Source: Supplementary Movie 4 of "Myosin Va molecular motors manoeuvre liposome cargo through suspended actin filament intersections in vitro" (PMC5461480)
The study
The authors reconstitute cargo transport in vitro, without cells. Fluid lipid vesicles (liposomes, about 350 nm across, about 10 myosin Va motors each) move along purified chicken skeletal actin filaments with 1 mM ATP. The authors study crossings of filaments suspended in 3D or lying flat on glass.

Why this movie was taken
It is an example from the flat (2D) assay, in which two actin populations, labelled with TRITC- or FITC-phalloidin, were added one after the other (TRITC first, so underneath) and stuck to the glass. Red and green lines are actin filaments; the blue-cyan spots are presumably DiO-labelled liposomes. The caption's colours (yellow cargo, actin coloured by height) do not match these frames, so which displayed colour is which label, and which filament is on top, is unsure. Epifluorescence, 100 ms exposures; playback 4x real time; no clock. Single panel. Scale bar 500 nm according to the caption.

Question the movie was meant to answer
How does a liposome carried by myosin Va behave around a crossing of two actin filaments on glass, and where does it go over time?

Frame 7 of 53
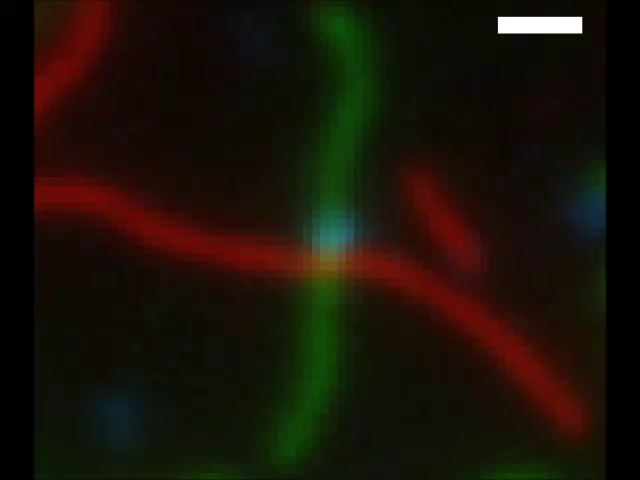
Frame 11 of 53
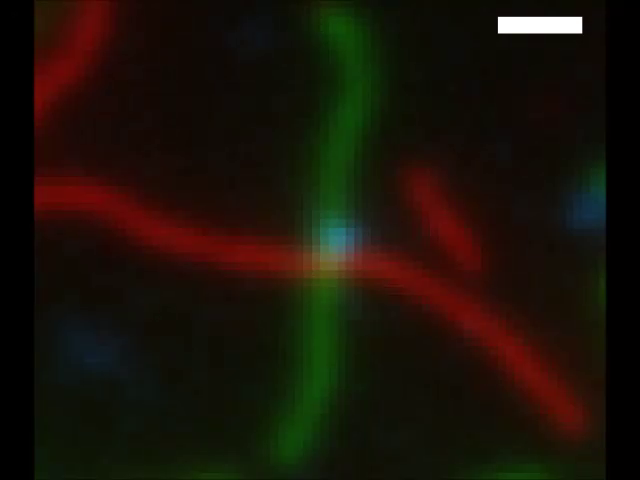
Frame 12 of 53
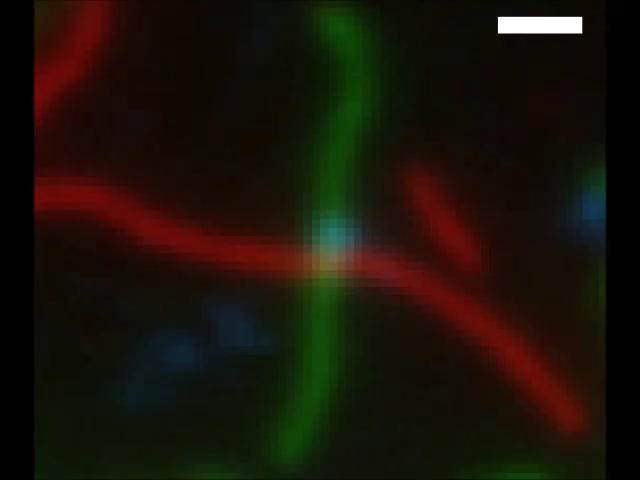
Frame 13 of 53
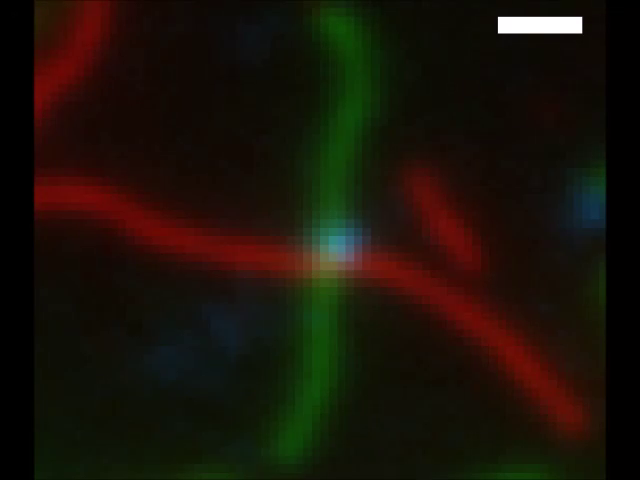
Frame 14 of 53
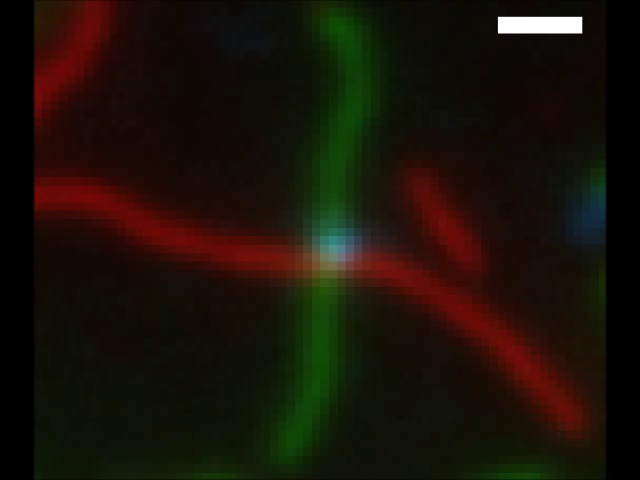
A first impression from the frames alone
The slow zone matches motor reach better than membrane contact. Frames: slowing starts with the centre about 145-165 nm from the second filament, and slow movement after the jump lasts to roughly 175-270 nm beyond it. The notes took one vesicle radius as membrane contact. Geometry says otherwise: a 350 nm sphere riding above glass has its widest part about 175 nm up, so a filament about 7 nm thick lying flat would touch membrane only within some tens of nanometres of the centre. A motor reach of several tens of nanometres (my assumption) would extend contact to roughly 120-150 nm sideways. The onset thus favours motor engagement or motor-head blocking over the vesicle body bumping into the filament. It does not decide between those two.

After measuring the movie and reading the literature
Vesicle slows at crossing; scale undermines motor-reach claim
In one filmed event a myosin-carried vesicle slows, stalls and then jumps at an actin crossing, but the distances used to credit motor reach rest on a scale bar that disagrees 1.9-fold with the paper's own figure, and a second vesicle at the same crossing stalled elsewhere, so the cause cannot be read from them.

What cannot be tested comes first. Deciding between motor reach, head blocking and membrane contact needs many crossings, a non-binding crossing filament and a trusted scale; none is available.

The event itself, one vesicle at one crossing, is real. It approaches along the green filament at 29 nm per frame, slows to 12 from frame 7, nearly stops in frames 14-29, then jumps past the red filament in one frame. Two breaks fit better than one. Drift is 1-2 pixels and no frames repeat. 

The distance argument fails to hold for three reasons. First, the 'slow zone' is two phases: mild slowing from about -164 nm (bootstrap -217 to -173) and a true stall at -92 to -56. Equal mild slowing occurs 384-451 nm past the crossing, so onset is weak evidence of contact. At the movie's scale the stall overlaps membrane contact for a sphere on glass (69 nm), while slow motion continues to +222 nm, beyond the 154 nm a 50 nm motor could reach.

Second, Supplementary Fig. 5C shows this crossing with a '500 nm' bar about 1.9 times shorter, relative to the same filaments, than the movie's. At that scale onset is near -310 nm, too far for motor reach, and the stall, -175 to -105, too far for membrane contact. The preferred mechanism changes with the bar. Line width favours one bar, vesicle width the other.

Third, another vesicle at this crossing (Movie 3) also slows between -195 and -111 nm, but runs through the first one's stall zone and stops over the crossing before turning. Stall distance agrees in 0 of 1 comparison. The shared slow stretch, 2 of 2, may belong to that filament.

Sideways position is less dependent on scale. In frames 7-29 the vesicle sits about 60 nm to the right, the way Movie 3's vesicle leaves; both vesicles are offset so when stalled. That fits motors pulling on red. Against it: the shift starts with slowing in only 1 of 2 vesicles, persists beyond rigid reach, and a leftward excursion of up to 57 nm occurs far from the crossing. A lean remains possible.

The ideas are the paper's own: hesitation, barrier and tug-of-war in the text, radius plus 50 nm motor in Supplementary Fig. 4 and 122.5 nm on glass in Fig. 5B. A simulation paper also has idle motors reaching the crossing filament. What remains new is one speed-distance profile on an uncertain scale. Verdict: slowing confirmed in one event, cause undecided, low interest.

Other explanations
1. Membrane body against the crossing filament (about 15%). Geometry, R=175 nm: contact at 69 nm if resting on glass with the filament top 14 nm up, 49 nm if on the lower filament, 0 if higher. For: at the movie bar the stall (-92 to -56) overlaps. Against: at the figure scale it does not; Movie 3 runs through this zone; the layer order is disputed, so red may not be an obstacle.
2. Fixed motor-reach boundary, as the finding says (about 10%). Reach with 50 nm motors: 137-154 nm hugging glass or actin, 121 with a 25 nm gap, 68 with a 50 nm gap. For: onset -164 at the movie bar is only just outside; at the figure scale the stall (-175 to -105) falls largely in range. Against: bootstrap onset -217 to -173 is outside; onset about -310 at figure scale is twice the limit; slow motion to +222 (or +415) is outside on either scale.
3. Vesicle lean or rotation around the filament plus ordinary speed variation or a local feature of the green filament (about 20% overall; about 40% for the onset alone). For: equal slowing and a comparable sideways excursion away from the crossing; two vesicles slow on the same stretch of the same filament. Against: the 15-frame stall at the crossing followed by a jump is the strongest slowing in the track.
4. Tracking, drift, splice or bleed-through (under 5%): blue and green fits agree to under 1 px, drift 1-2 px, no identical frames.
Motor-head blocking on the track cannot be separated from the best explanation or rival 1.

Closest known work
Nearest: PMC5461480 (opened; text, supplement, figures): the same event, radius-plus-motor reach, barrier, hesitation and tug-of-war. What is left as new: only a distance-resolved speed and sideways profile of 1 straight event, on an uncertain scale. PMC3573032 (opened, passages): simulated myosin-V cargo in which idle motors reach a crossing filament and filament separation (74 nm head-to-head reach) controls switching; simulation and vertical separation, no slow-down distance. PMC4685436 (search opening only, not opened): myosin Va stiffness believed to govern navigating intersections. Other searches found no closer open paper.

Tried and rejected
Drift, duplicate frames, blue/green disagreement and fixed channel offset do not explain the stall or shift. Scale checks disagree: red line FWHM 213 nm favours the movie bar; the vesicle's excess width over the red line, about 8.5 px, implies by my shell estimate about 175 nm diameter at the movie bar and 330 nm at the figure bar, favouring the figure, but colour-dependent blur weakens this; speed (about 290 or 540 nm/s against 423 in 3D) does not decide. Camera pixel size not found. Movies 1 and 2 too coarse, with crossings placed by eye, for stall distances. My first reading, that the sideways shift marks motor engagement at onset, was narrowed because Movie 3 does not repeat its timing.

